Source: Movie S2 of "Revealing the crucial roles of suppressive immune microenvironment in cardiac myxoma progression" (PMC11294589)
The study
The authors profile cells from human cardiac myxomas, a tumour of the heart, by single-cell sequencing and tissue staining. They then culture cells isolated from patients' tumours with or without macrophages to study how the two cell types affect each other.

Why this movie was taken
It is the macrophage-only culture, one of three conditions filmed (myxoma cells alone, macrophages alone, both together). The macrophages are made from the human monocytic line THP-1 by 48 h of PMA (100 ng/ml). The methods give 4,000 cells per well of a 96-well plate, with no inhibitor mentioned for this control. Single panel, greyscale Incucyte images through a 10x objective; no fluorescent marker is described. Images were taken every 4 h for 72 h; the printed clock runs from 0d 0h 0m to 3d 0h 0m. Field 1.75 x 1.29 mm; scale bar 400 µm. The movie was identified from its caption and file order; no label in the frames names the cells.

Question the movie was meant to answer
How do macrophages cultured alone behave over three days, in number, shape and position?

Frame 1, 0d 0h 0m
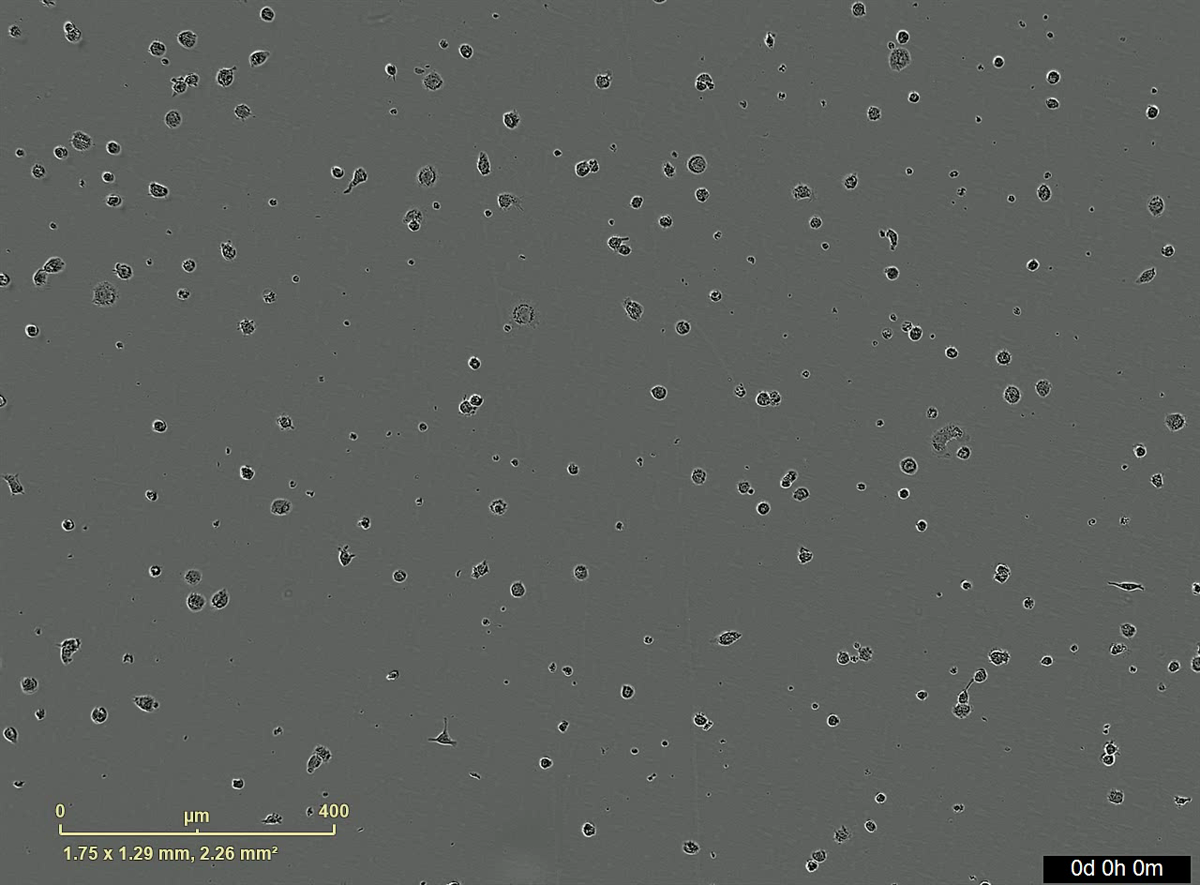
These are probably THP-1 macrophages, cells of a human monocytic leukaemia line that PMA has pushed toward a macrophage state. PMA activates protein kinase C; in other work this largely takes THP-1 cells out of the cell cycle and turns on the integrins and actin adhesions that let floating monocytes grip plastic, spread and crawl. Differentiation is often uneven, so rounded and spread cells can coexist. With no myxoma cells to supply signals or contact, this culture tests what the macrophages do by themselves: whether they persist, divide, spread, move or gather.

At the start the population is sparse and mostly weakly spread. Most cells are compact and round, roughly 15–25 µm across, singly or in twos and threes, with wide bare substrate between them. A minority have engaged the surface more fully: a few are flattened with granular cytoplasm, including a crescent-shaped cell curved beside a round neighbour, and a few are spindle-shaped or drawn into points. One thin process bridges two nearby cells. The ruffled outlines of many round cells suggest active membrane, though early blebbing could look similar. The smallest bodies are probably fragments or dying cells, perhaps from replating. One frame cannot show viability, division or movement.

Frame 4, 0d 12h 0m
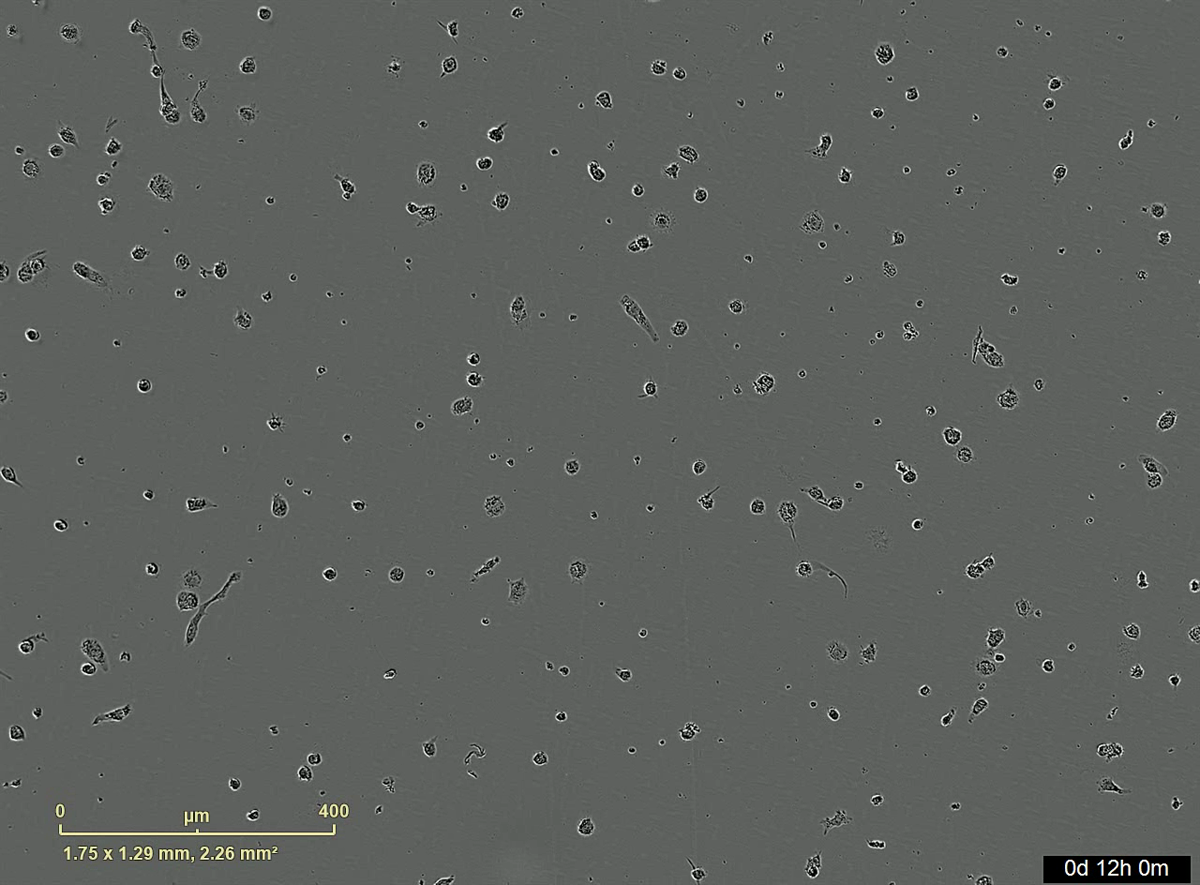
Over these 12 hours some of the macrophages break symmetry and start probing the substrate, while most stay compact and near where they began. In a trio of round cells, one flattens by 8 h and stretches to about 125 µm by 12 h as its two neighbours remain round, so readiness to polarise varies from cell to cell, consistent with uneven PMA differentiation. Other cells put out thin, curved processes, and by 12 h a long strand joins two cells. These are probably actin-driven protrusions, or tails left when the rear fails to detach as myosin pulls the body forward.

The shapes are reversible: what is probably the crescent-shaped cell draws into a spindle by 4 h and is rounded by 8 h, still beside its neighbour. This looks like cycles of spreading and contraction more than steady maturation.

One macrophage apparently dies. At right of centre a round cell buds a small bleb at 4 h, carries a thin, empty-looking blister at 8 h as its body breaks into granules, and is a still clump by 12 h. By contrast, a faint granular patch near the right edge is uncovered as a living cell slides off it, so it is probably membrane and adhesion material left on the plastic. Mouse macrophages leave such fragments when their edges retract (PMC6750930).

Cell number shows no obvious rise, and no colony or large aggregate forms. With 4 h between images, brief divisions could be missed.

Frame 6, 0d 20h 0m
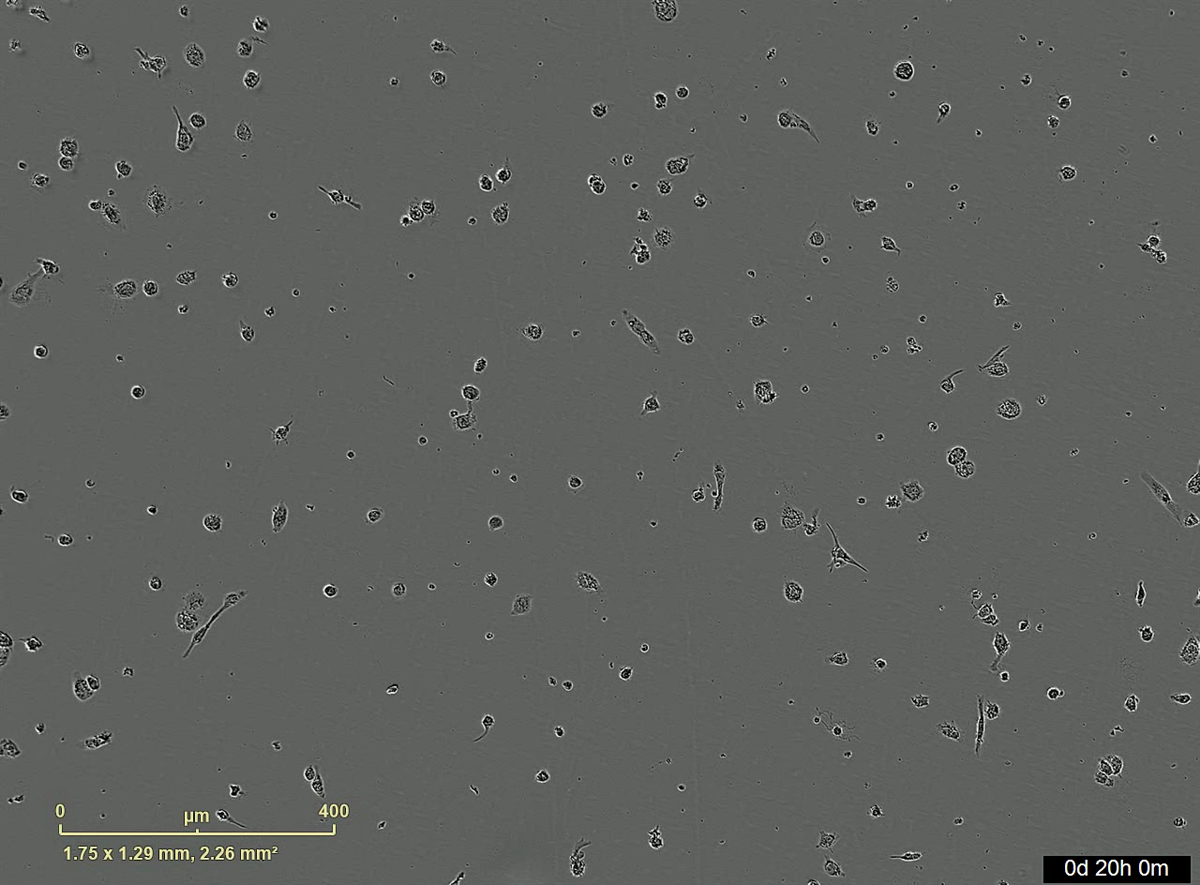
Over these 8 hours elongation becomes a longer-lived state in a few macrophages, without committing them to travel. The stretched cell of the trio is still a long spindle beside its neighbours, and another near the centre of the field holds its shape, about 85 µm long, with little drift. At least two more cells, each beside a rounder one, lengthen by 16 h and remain extended at 20 h. They are probably held by stable adhesions at both ends. This qualifies my earlier emphasis on rapid reversal: some cells cycle, others hold.

Elsewhere processes are remodelled. The long strand joining two cells has broken or withdrawn, leaving one with a tapering tail. What is probably the curved-tailed cell has a straight process about 100 µm long at 16 h, then a shorter, three-pointed form at 20 h. A small body now has fine radiating fibres, either exploratory filopodia or retraction fibres from a shrinking cell.

Separate cell-sized bodies become roughly 10–15% fewer between 12 and 20 h. Some of this may be cells drawing together, but a granular body that had not moved is gone at 20 h, leaving only specks, so detachment of dead cells probably contributes.

Most cells remain compact and scattered. Small contacts form and loosen, but I see no clear division or growing aggregate.

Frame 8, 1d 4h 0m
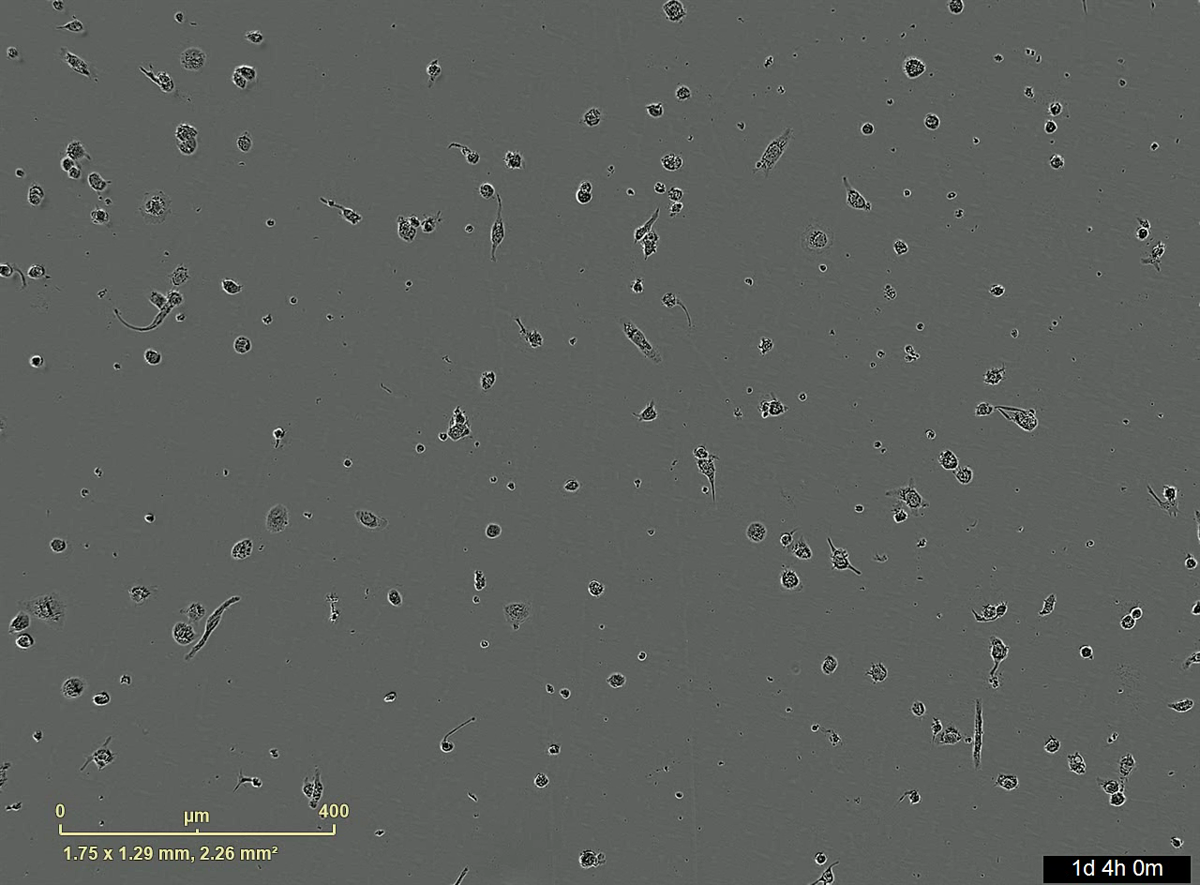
Over these 8 hours the macrophages keep remodelling their anchorage, and more of them send out long processes, though the culture stays scattered. The trio's spindle, the central one and one beside a formerly close round neighbour hold their shape and place, fitting stable adhesions. Near the right edge, a broad spindle narrows by 24 h and is probably the compact body lying beside thin strands at 28 h, as if contraction outpaced detachment.

Other cells repolarise: one tailed cell now extends its process the opposite way, and a curved process of roughly 100 µm appears within 4 h in a small group near the left edge. Another cell shifts a few tens of micrometres and turns, so some elongated cells do crawl. One keeps a drawn-out end near a round neighbour while its body swings around, perhaps tethered there.

The small body with radiating fibres has lost them and shrunk, favouring retraction, possibly death, over exploratory filopodia. Cell number looks similar, with no clear division; touching pairs could simply be cells meeting.

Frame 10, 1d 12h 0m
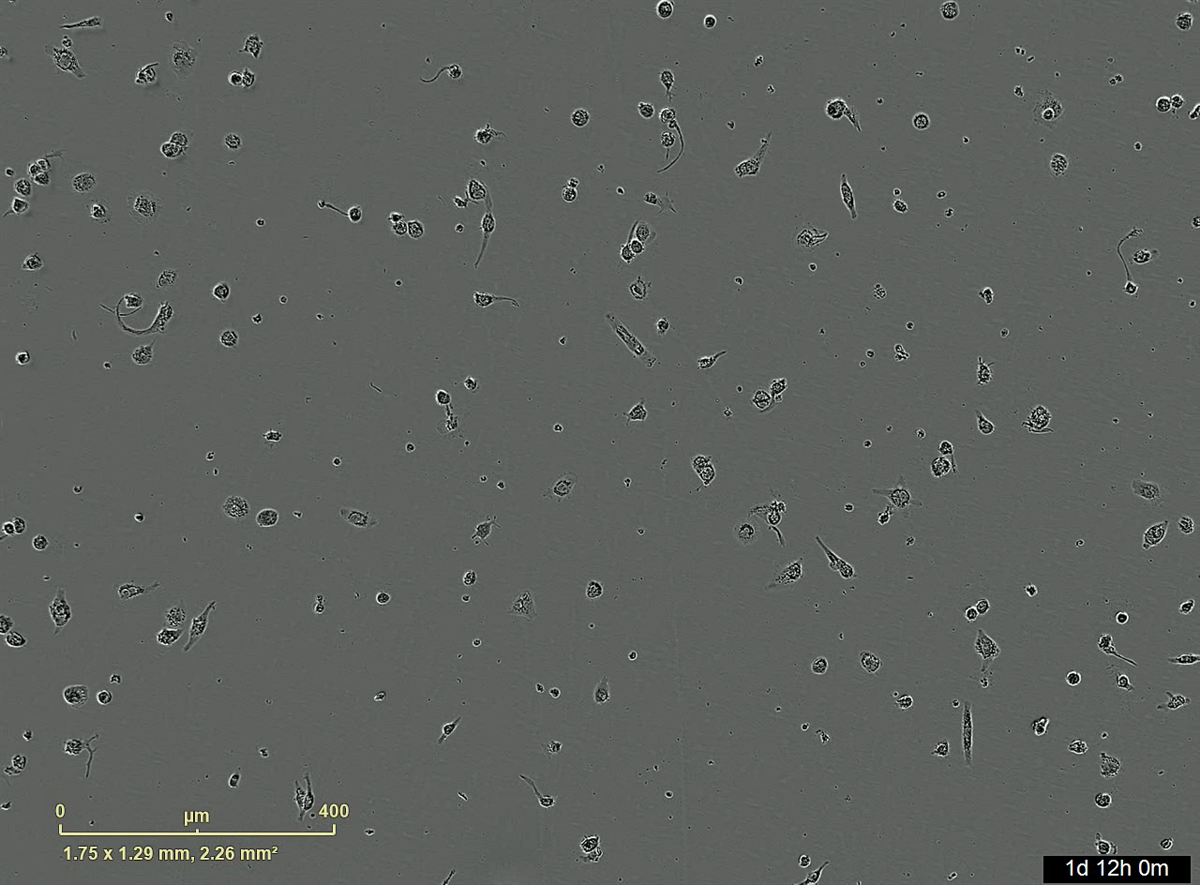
The macrophages go on exchanging one shape for another, with little net travel: the whole field drifts slightly between frames, so a small shared shift is not crawling. The trio's spindle, long my example of stable anchorage, shortens from roughly 110 to 80 µm and thickens by 36 h, probably because an end adhesion released under myosin tension. The central spindle does the opposite: after holding its length it grows from roughly 85 to 105 µm, while the lower-right spindle stays near 100 µm. Anchored cells thus contract, extend or hold independently, even in one shared medium, so the control is probably local to each cell.

Polarity also changes. A cell with two opposed processes smooths into a spindle by 32 h, then has its body at one end and a single tail by 36 h. Nearby, what looks like a round cell flattens by 32 h and elongates away from its neighbours.

Near the right edge, a broad flat cell lies where I described strands at 28 h. It may have re-spread, or the strands were a thin cell's edges, making my contraction reading uncertain.

Cell number looks similar; I see no clear division or growing cluster.

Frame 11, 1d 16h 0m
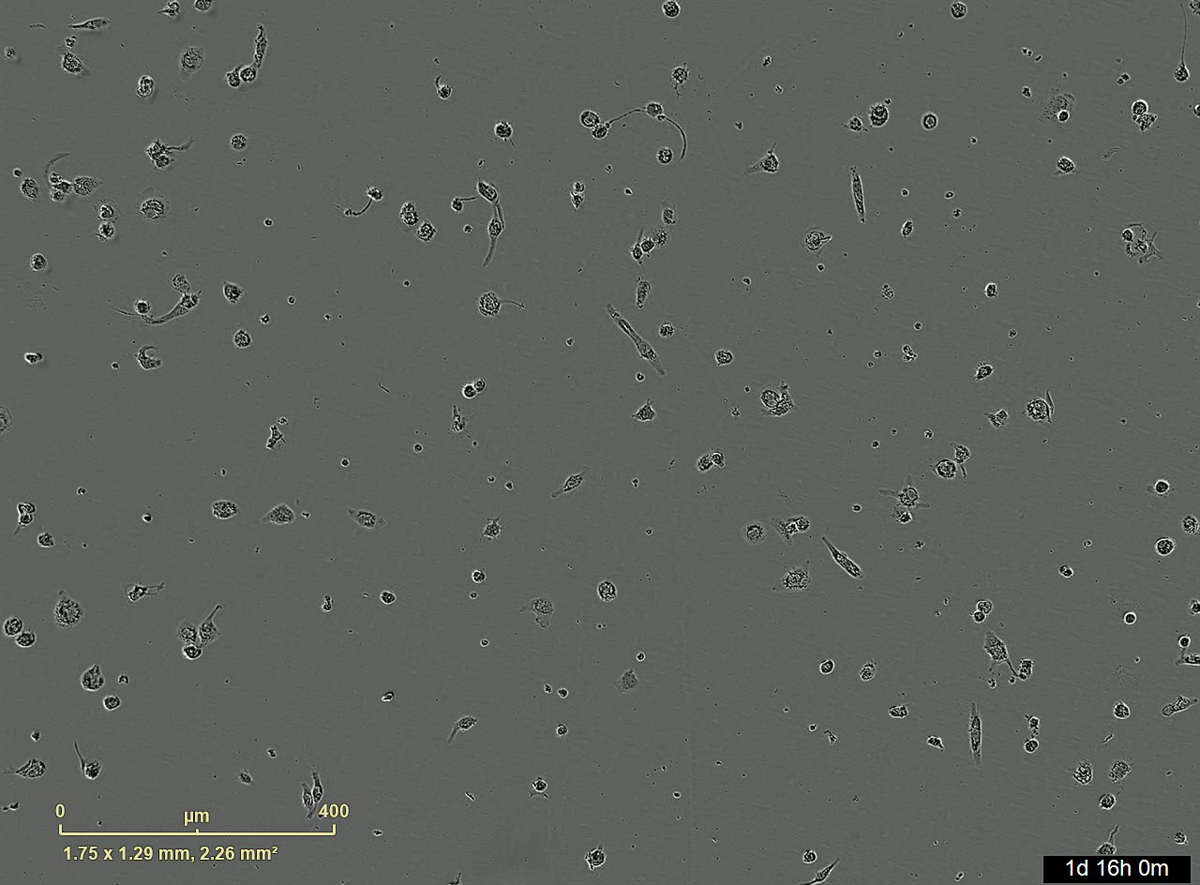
Some macrophages now seem to convert elongation into travel, so my "little net travel" understated their motility. In the upper-centre group, four bodies lie where four lay before, but one now touches a formerly isolated round cell, joined to the others by a strand about 60 µm long that reaches back to where it probably lay 4 h earlier. Probably a cell crawled across and its rear stayed attached. Division is less likely given the unchanged local count, although 4 h gaps leave identities uncertain. Near the right edge, a long process has disappeared and a round cell now sits against a spindle that was already at the field edge, about 100 µm from where the tailed body had been, perhaps because the body was pulled along its process.

Anchored cells also change: the central spindle lengthens from roughly 105 to 135 µm, so its "stable" adhesions still allow extension. The process curved around a round neighbour straightens, perhaps under tension, and a nearby compact cell flattens to points. Elsewhere, a tailed cell becomes compact.

Cell number looks similar, and the small contacts still rearrange without a large aggregate.

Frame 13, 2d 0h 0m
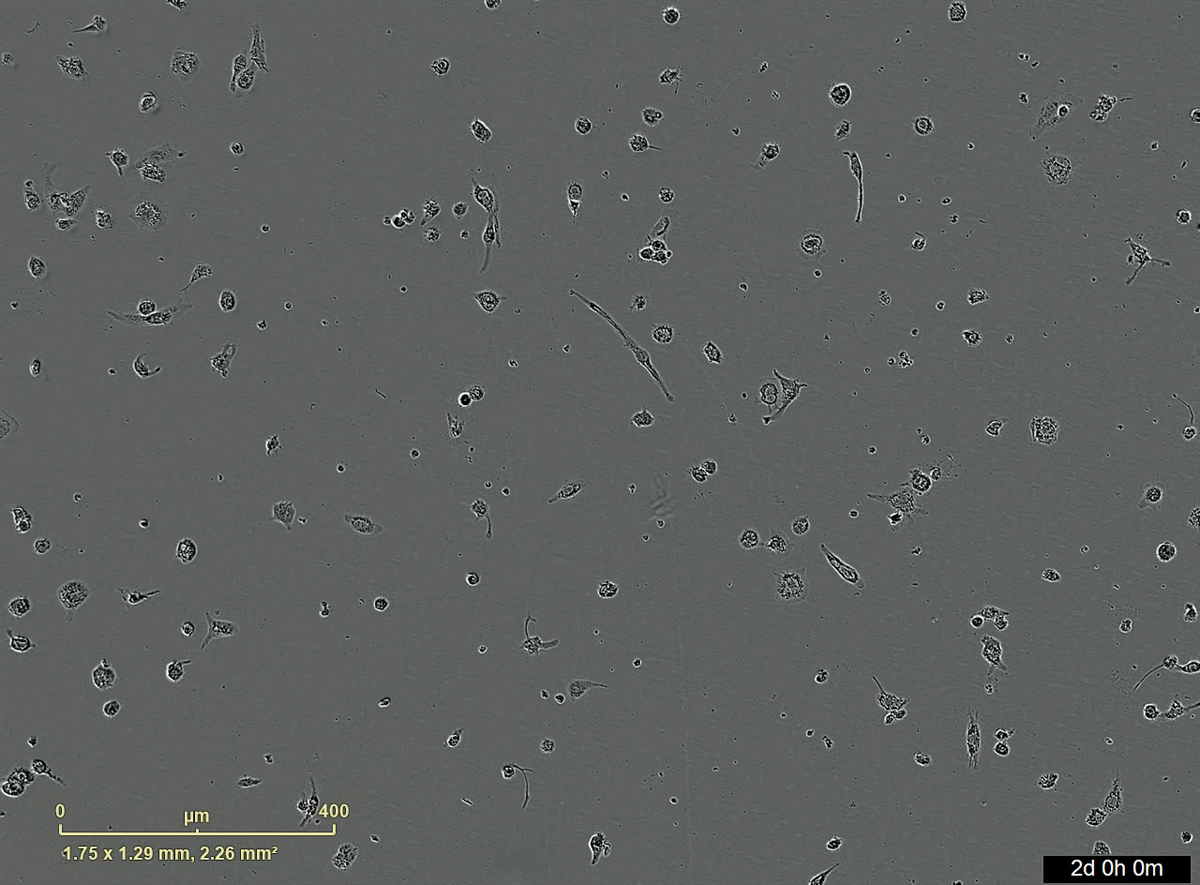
Elongation in some macrophages now goes well beyond holding or small adjustment. The central spindle lengthens from roughly 135 µm to about 170 µm by 44 h and 220 µm by 48 h, with its body toward one end and a long, thin process behind or ahead. Its ends have moved apart, probably because one adhesion holds while the cell extends or crawls from it. Thus the anchored state can be a stage in stretching. The lower-right spindle keeps its length, though its ends split into fine parallel fibres.

Other cells spread or release. A compact cell wrapped against a round neighbour at 44 h is broad and pointed by 48 h. In the upper-centre group the long strand has gone and the cells are compact and separate, so that connection was temporary, fitting a retraction tail.

Near the right edge a macrophage that was a smooth, bright sphere at 40 h turns lobed at 44 h, without moving, and is smaller by 48 h. Rounding, lobing and shrinking in place suggest it is dying, probably by apoptosis, although no death marker was used.

Contacts form and dissolve: a lower-left threesome separates, while three cells near the lower-right spindle come together. A small clump of round bodies at left of centre could be cells meeting, fragmentation or division. Overall number looks similar, without a large aggregate.

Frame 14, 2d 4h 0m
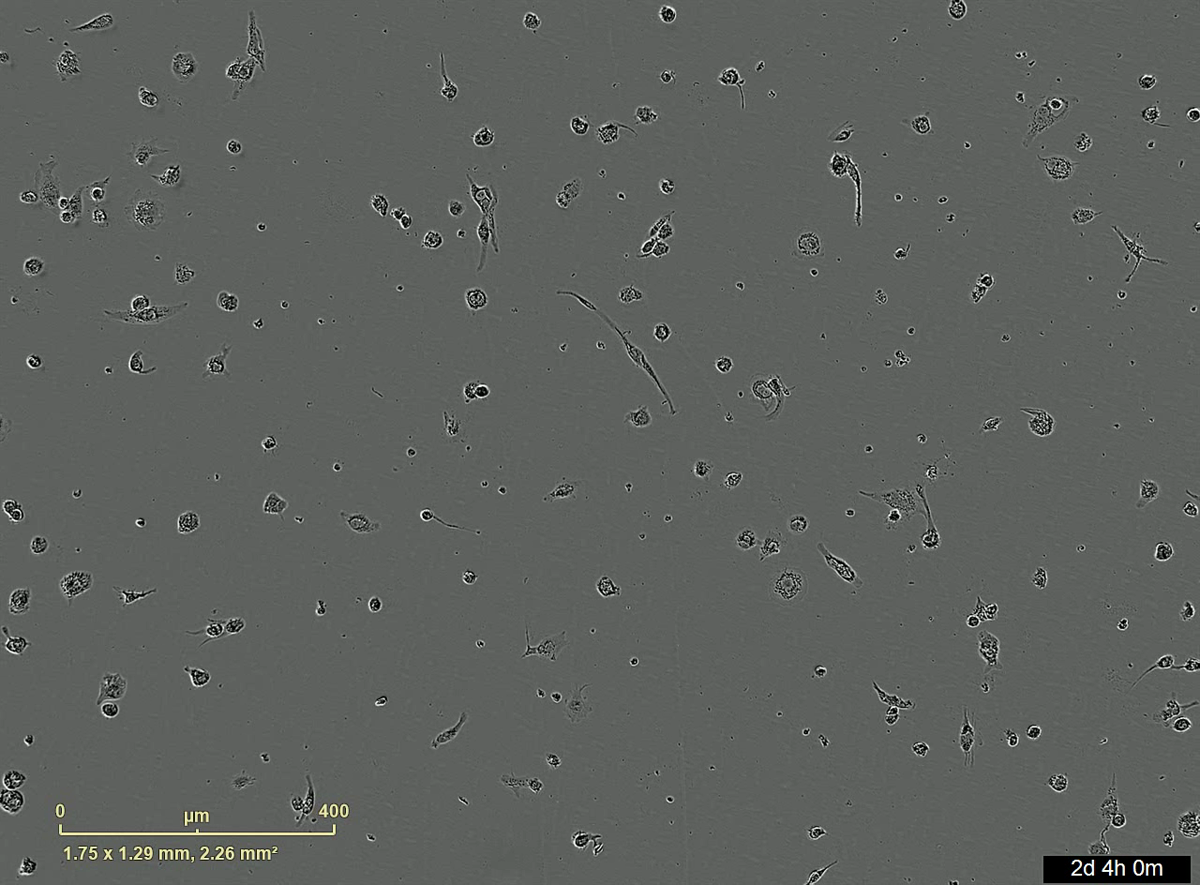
Several macrophages now probably crawl forward faster than their rears let go, so a long process can be the trace of travel. Beside the branched flat cell at right of centre, a formerly round body lies about 85 µm away, with a tail of some 75 µm reaching back to where it had been. Left of centre, a short-tailed cell has made a similar shift, its 80 µm tail ending near its old site. This fits myosin pulling the body forward while rear adhesions persist, so some processes I described as sent out may instead have been left behind.

The central spindle stretches again, from roughly 220 to 250 µm, but its body barely moves, so it is lengthening more than travelling. At upper right, a previously separate round cell has probably moved about 100 µm to touch an elongated cell. Elsewhere a spiky flat cell gains a smooth, thin rim, suggesting a more continuous lamella.

Cell number looks similar, without a large aggregate.

